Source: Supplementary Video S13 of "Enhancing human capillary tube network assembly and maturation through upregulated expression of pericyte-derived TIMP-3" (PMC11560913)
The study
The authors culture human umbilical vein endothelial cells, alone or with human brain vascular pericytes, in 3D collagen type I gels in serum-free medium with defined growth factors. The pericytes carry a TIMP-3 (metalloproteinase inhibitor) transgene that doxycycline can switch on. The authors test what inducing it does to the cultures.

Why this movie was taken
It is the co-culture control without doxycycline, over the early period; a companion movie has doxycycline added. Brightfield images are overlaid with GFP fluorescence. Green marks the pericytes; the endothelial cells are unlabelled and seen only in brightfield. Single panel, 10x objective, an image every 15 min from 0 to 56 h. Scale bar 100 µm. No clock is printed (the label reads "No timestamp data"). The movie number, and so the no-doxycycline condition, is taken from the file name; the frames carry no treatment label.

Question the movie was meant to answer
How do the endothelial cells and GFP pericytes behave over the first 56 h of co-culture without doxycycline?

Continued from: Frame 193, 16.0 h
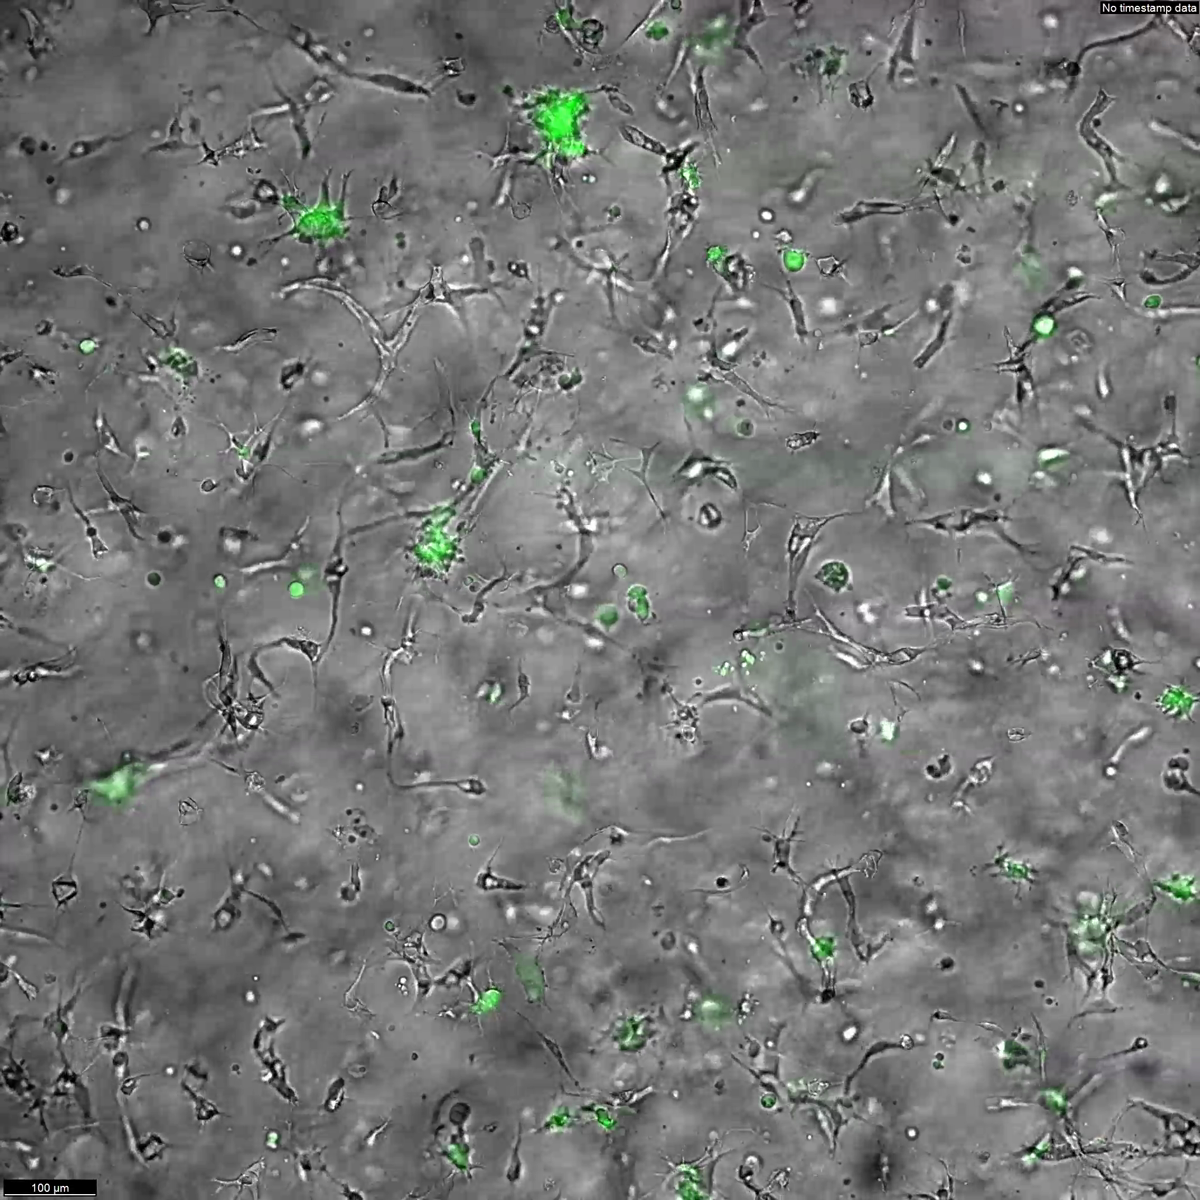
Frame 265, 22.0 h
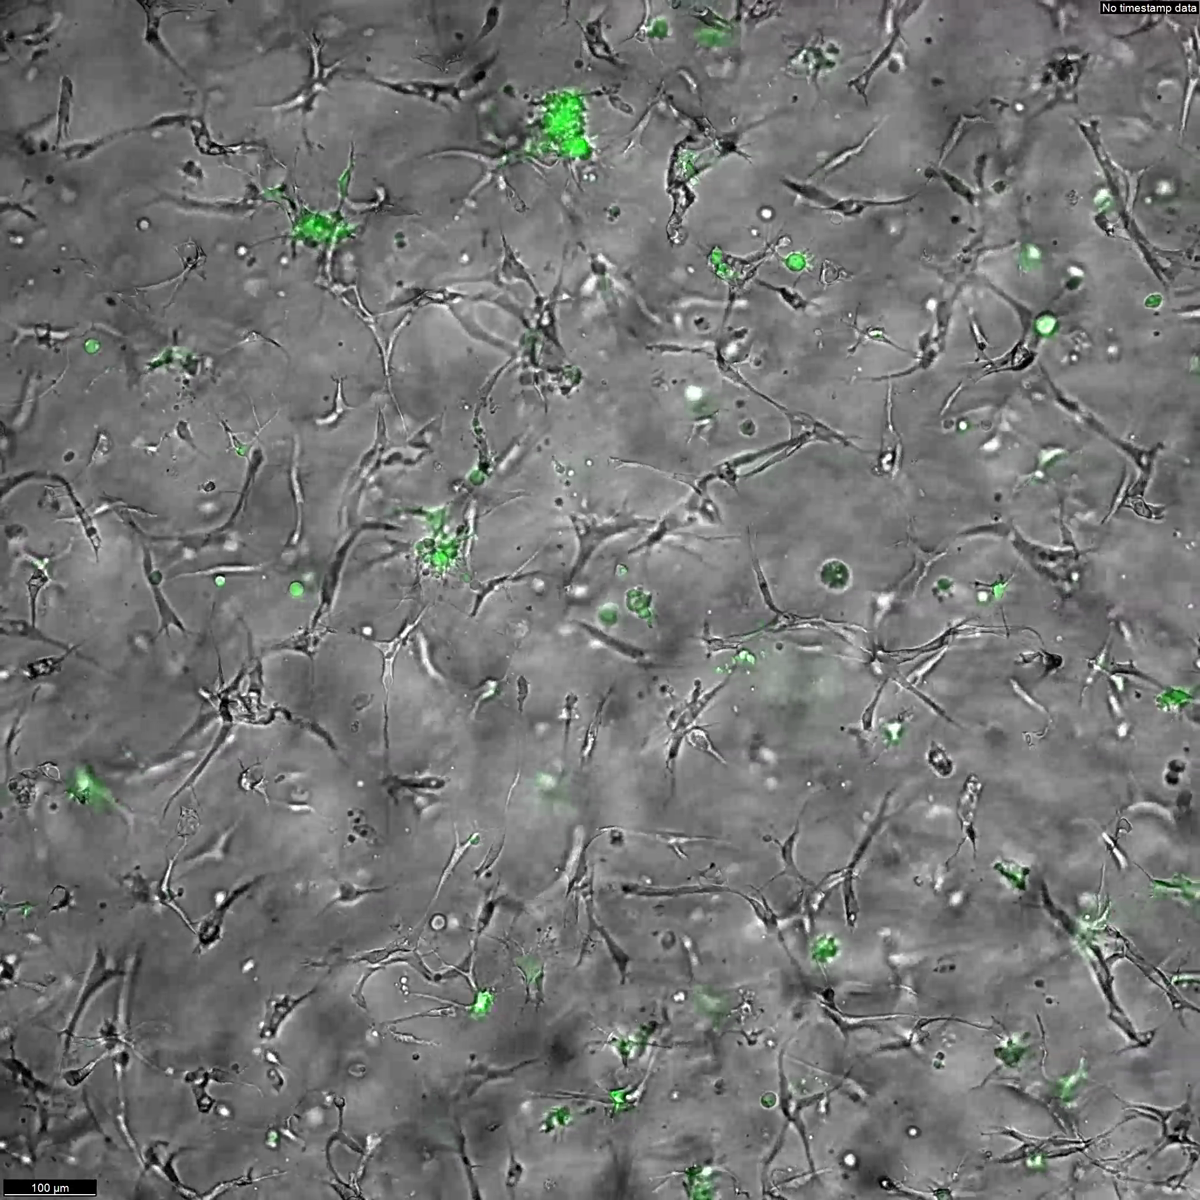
The endothelial cells are shifting from joining pairs end to end to building multi-branched junctions. Right of centre, separate strands converge on one node by about 19 h, and by 22 h several arms radiate from it. Converging tips probably follow tension-aligned collagen, with cell-cell junctions holding the node. The forked cord at the upper left persists and by about 21 h a branch links it to the underside of the neighbouring clump, whereas the L-shaped cord thins to a thread, so stabilisation remains selective.

At the lower right, the pale-cored arc that reached the round pericyte comes apart: by 21 h only a strand running past the pericyte remains, and by 22 h that has gone from view. The core was therefore not a lasting lumen. The endothelial stalk on the pericyte's other side persists, so it loses one contact and keeps another. New cords extend nearby, including a thick one running through a mixed endothelial-pericyte group from about 20 h, and a cord from that group advances toward the star-shaped pericyte.

Some pericytes are becoming more active: one at the far right elongates, and the upper-left clump sends out longer GFP-positive processes. Most stay near their starting positions, without visibly coating cords.

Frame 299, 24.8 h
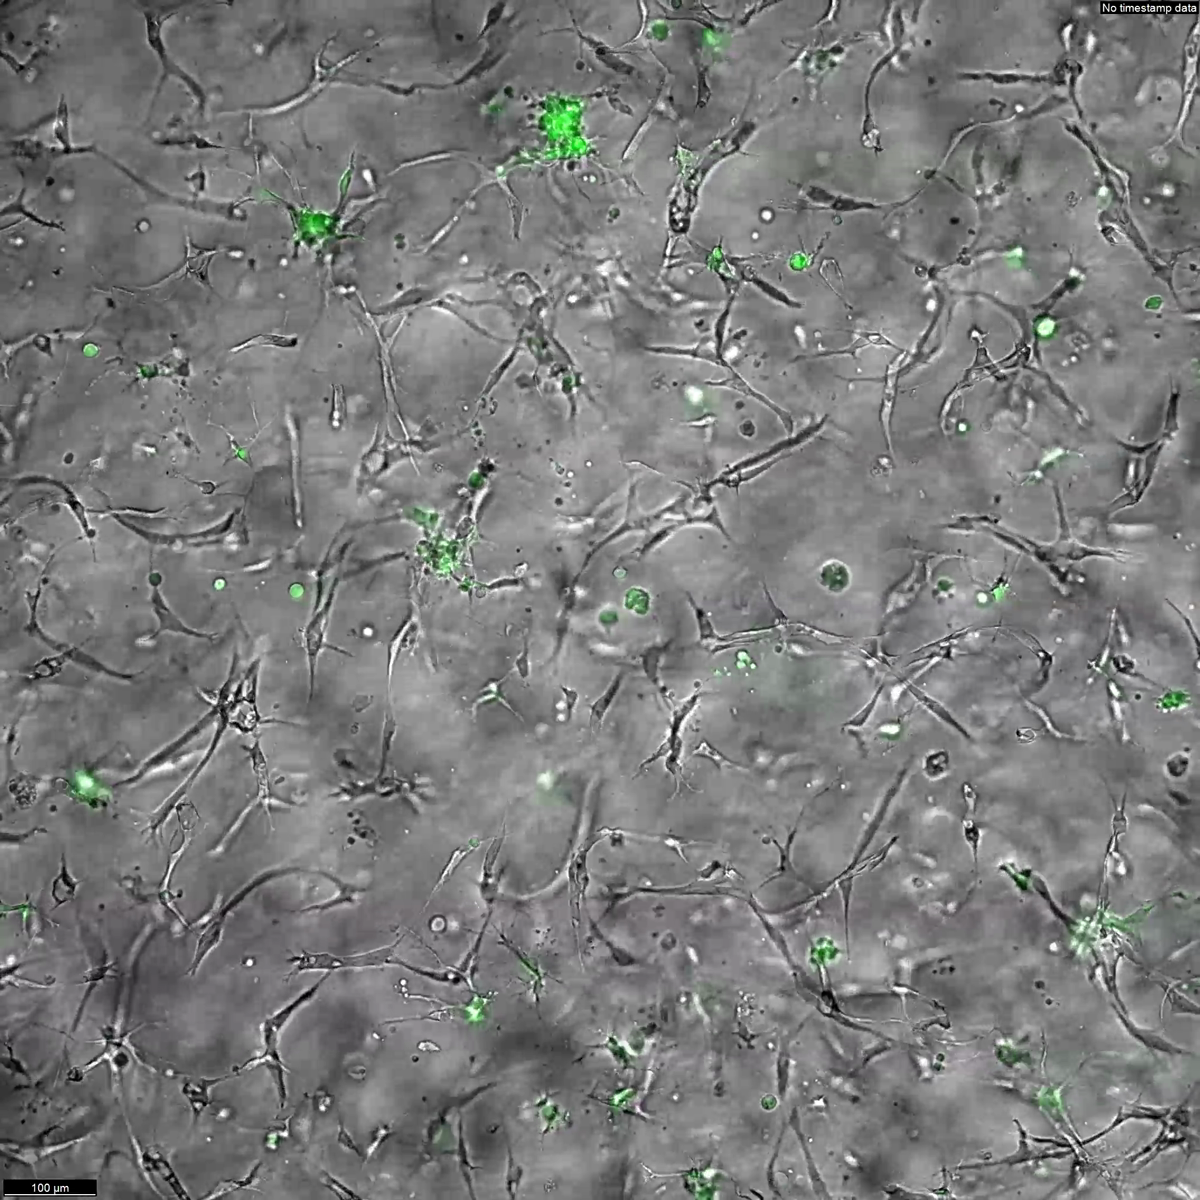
The endothelial cells are now joining separate branched groups into larger networks. Toward the lower right, a branch of the horizontal cord grows down from about 22.5 h and meets the cord below by about 23.4 h. That link persists to 24.8 h, although a different depth could mimic the join. Near the upper right, a new curved strand spans toward a neighbouring group. Leading cells probably follow collagen tracks, with cadherin junctions securing successful contacts. The multi-armed node right of centre has now persisted for about 6 h. Parallel-edged segments still do not prove lumens.

The new lower-right link ends at the cord beneath the round pericyte, which still sits on its endothelial stalk and barely moves, so endothelial growth adds to an existing contact. In the mixed group, pericytes extend longer GFP-positive processes, and the group's advancing cord meets the star-shaped pericyte by about 24 h, after which that pericyte lies in line with it. The uppermost clump sends a GFP-positive process along an endothelial strand as far as a branch point by 24.8 h. This could be early recruitment or simply exploration; the clump itself remains compact, and no pericyte coat is visible.

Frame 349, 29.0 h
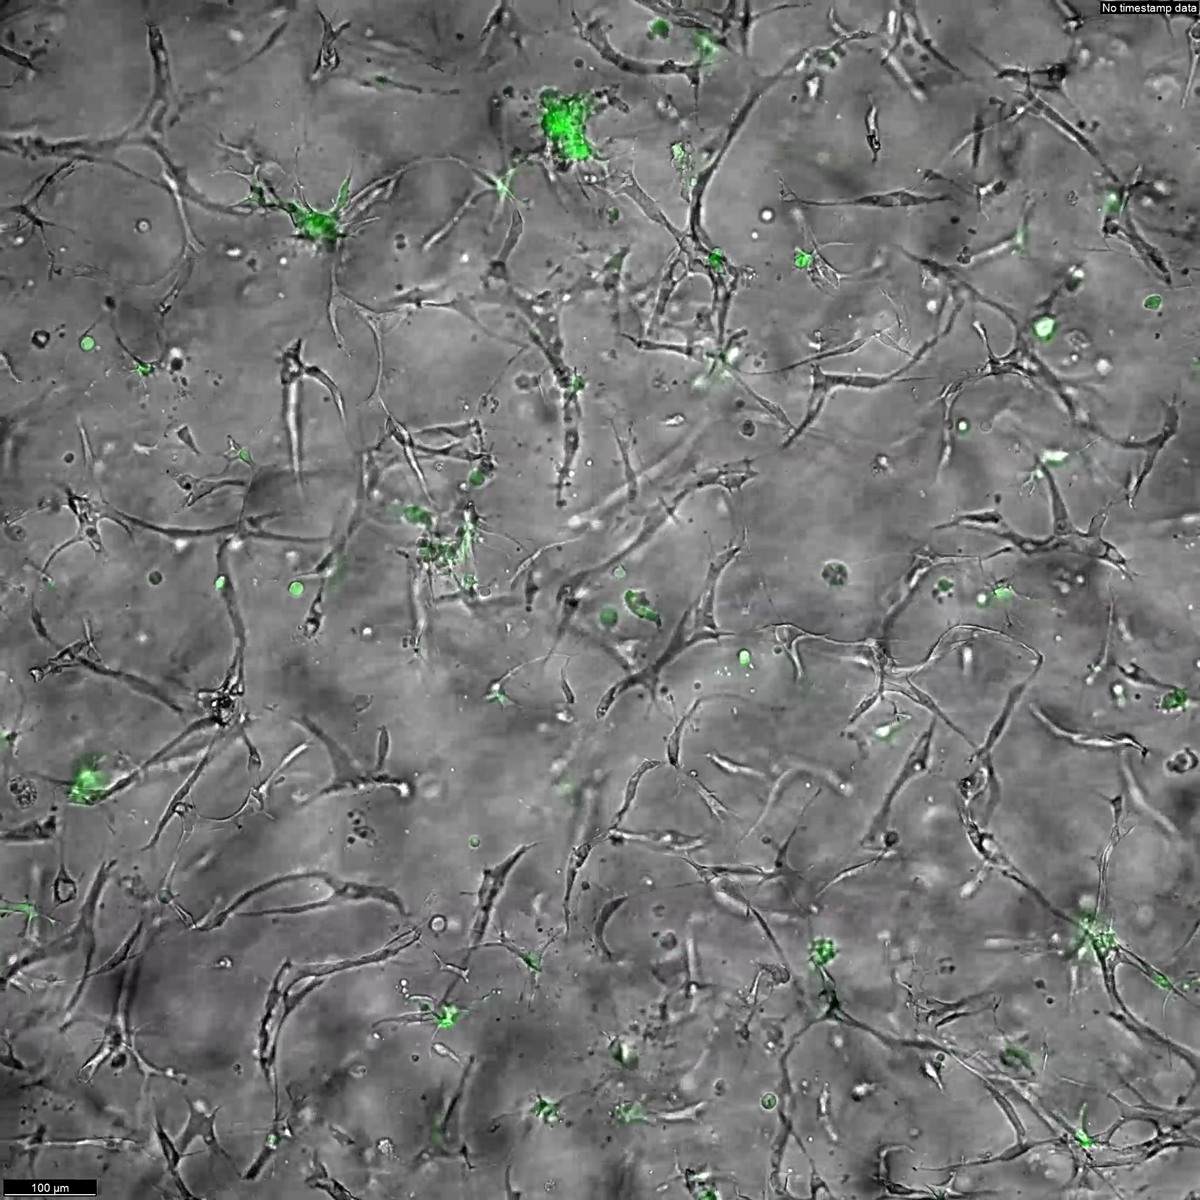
The endothelial cells are building longer multi-branched paths by recruiting isolated cells as bridges. At the lower right, a rounded cell elongates and joins a spindle-shaped neighbour by about 26.2 h. The pair links to the mixed endothelial-pericyte group by about 26.9 h, and by 29.0 h its upper end meets strands descending from the branched node above. At the left, two processes rising from a cell-rich node draw together and reach a horizontal cord by about 28 to 28.5 h. Cadherin junctions and traction along collagen probably secure these links. Pruning continues: the lower-right horizontal cord is breaking into segments, although its downward branch persists, thinner. Pale cores still do not establish lumens.

Pericytes are now taking places within these paths. From the uppermost clump, the GFP-positive process of 24.8 h condenses by about 27 h into a star-shaped body at the endothelial branch point, about 45 µm from the clump's edge, so this clump has begun to release cells. The new lower-right bridge runs through the star-shaped pericyte's position; its GFP fades there by 27 h, so it may have flattened, moved along the cord or left focus. The round pericyte keeps its stalk, and GFP haze spreads into the node beneath from about 28 h. In the mixed group, GFP runs along one cord, fitting association but not yet coating. Near the centre, a round pericyte elongates in place.

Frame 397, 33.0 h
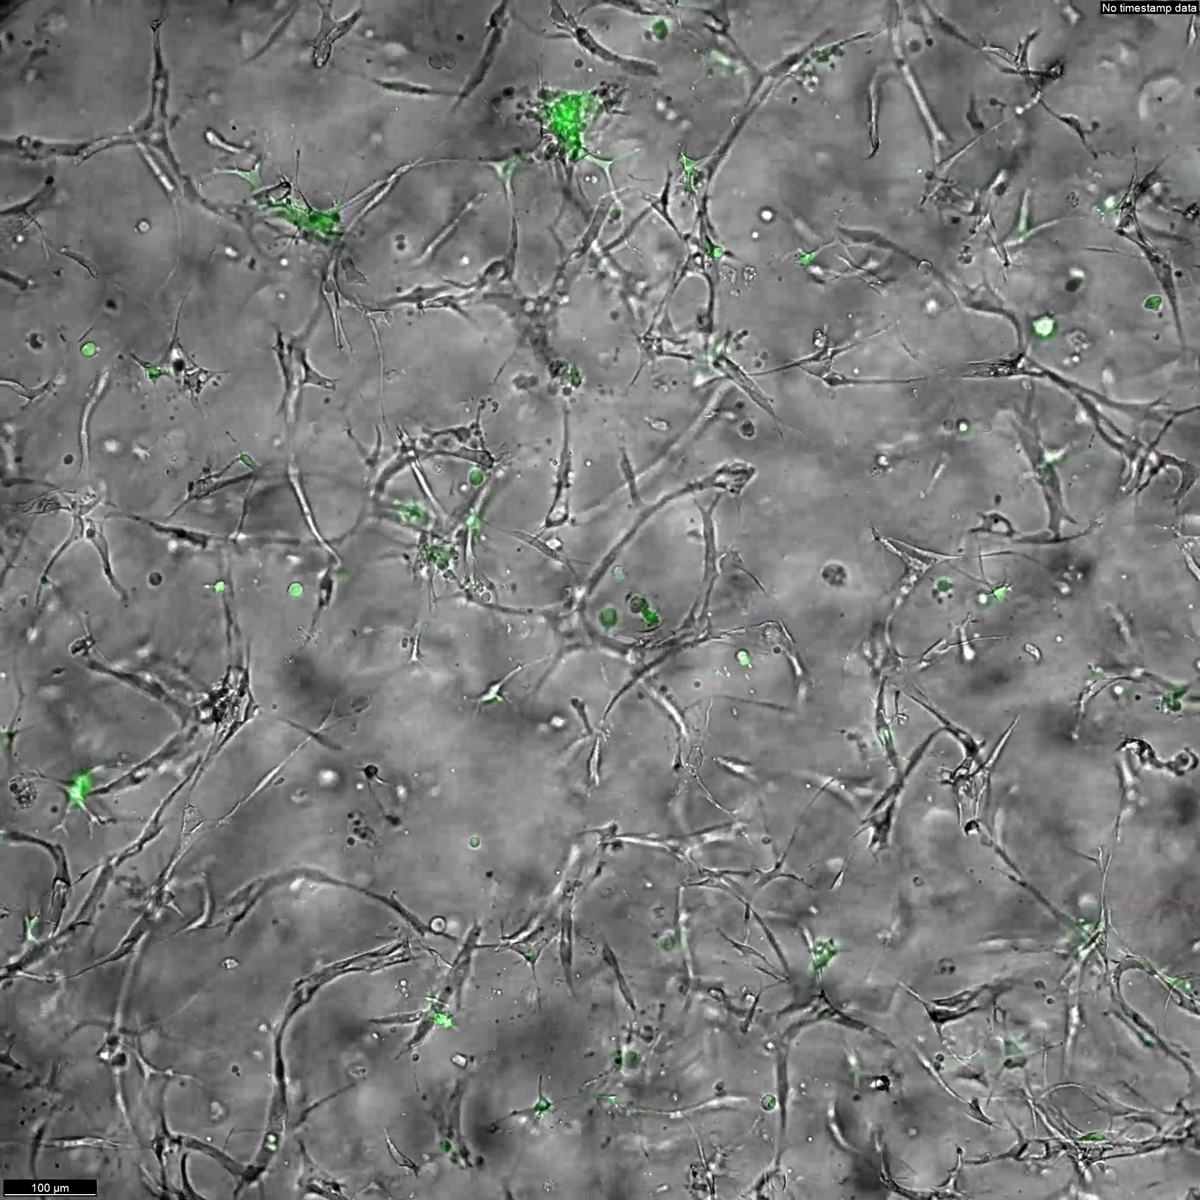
The endothelial cells are consolidating some long paths while dismantling others. At the lower left, curved segments have joined into a broad U-shaped cord, and near the centre arching strands now almost enclose a loop. Toward the upper right, a new horizontal strand meets the long descending cord. Cadherin adhesion and traction through shared collagen probably favour well-anchored connections.

The multi-armed node right of centre fails: its long right-hand arch breaks between about 30.3 and 31 h, its leftward link is then lost, and by 33.0 h a mainly vertical strand remains, so even a junction that held for more than 10 h is not permanent. Possibly, broken links shift tension and promote further retraction.

As that strand extends downward, the compact pericyte below it elongates alongside it from about 31.7 h. The alignment covers only a short stretch and contact remains unproven at one depth. The pericyte that left the uppermost clump stays at its endothelial branch point, and by about 31 h another GFP-positive cell reaches from the clump's opposite side onto a strand, so release continues slowly. The upper-left clump also elongates along its neighbouring cord, but pericyte coats and lumens are still not established.

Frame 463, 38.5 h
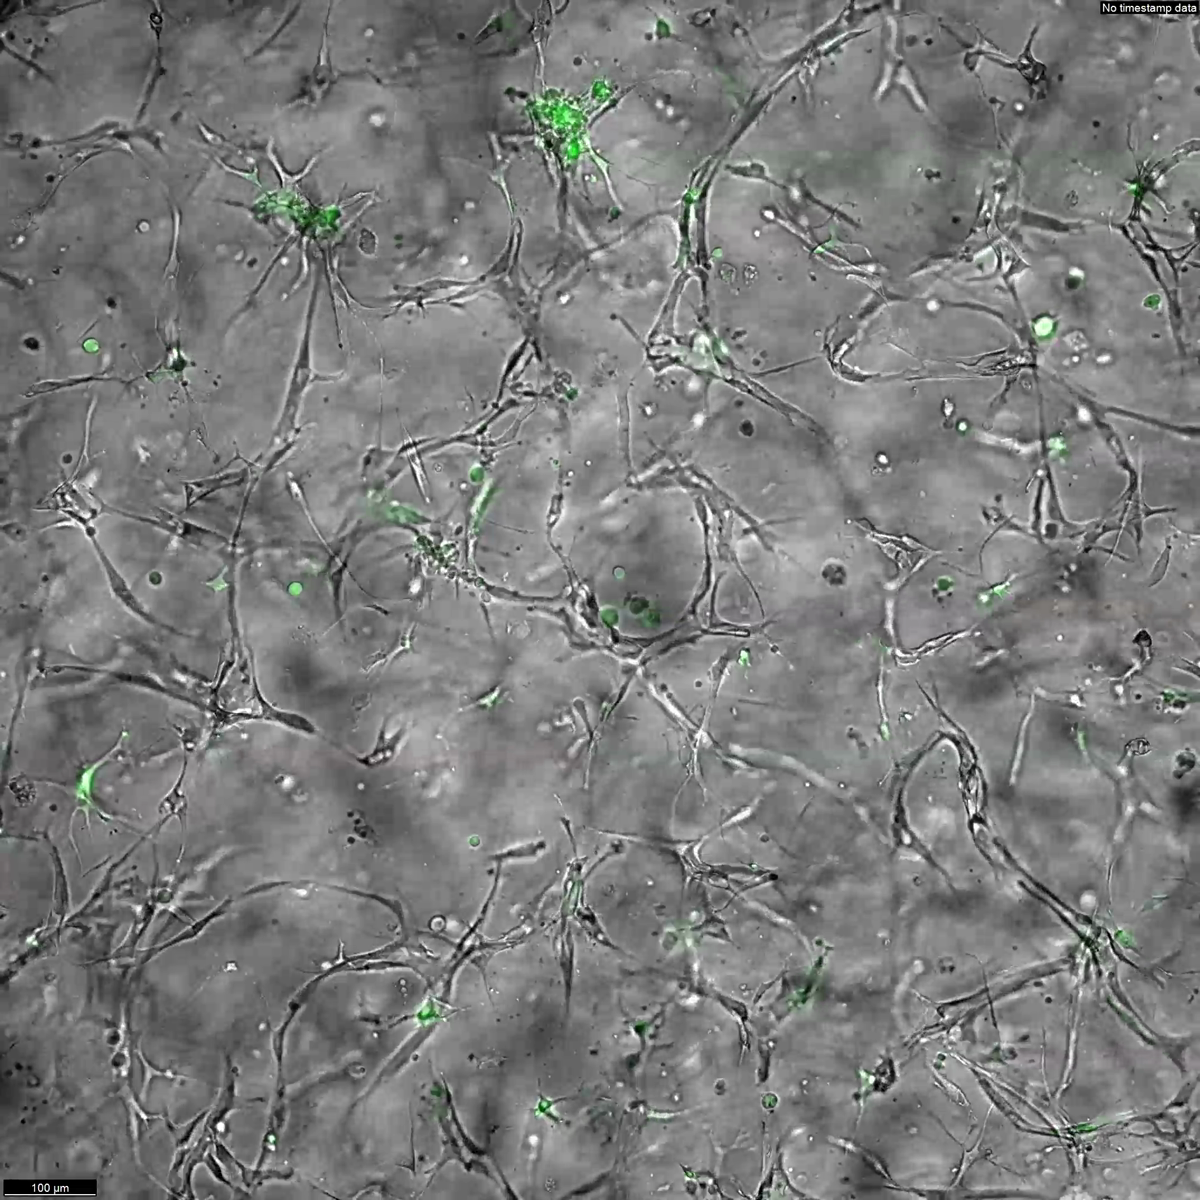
The endothelial cells are linking local groups into longer routes and thickening some established cords. From about 36.7 h, a long, smooth segment extends from the central loop and reaches the arched cord at its lower right by about 37.6 h. From that arch, the thin cord descending to the mixed group becomes continuous and much thicker, probably as more cells pull in along the same collagen tracks. Its parallel edges could mark a lumen, a matrix tunnel or cells lying side by side. Pruning still reaches older structures: the forked upper-left cord loses its branches, and the central loop's diagonal left limb disappears, leaving it open.

Pericyte alignment is becoming more frequent but stays patchy. A star-shaped pericyte right of centre, near the top, is now stretched along a cord, and a compact pericyte at the lower right has elongated. The pericyte aligned at 33 h stays by its strand, which separates from the arch by 38.5 h, so this association outlasts that link. The uppermost clump has grown GFP-positive lobes at its edge, probably further loosening after the cells it released earlier.

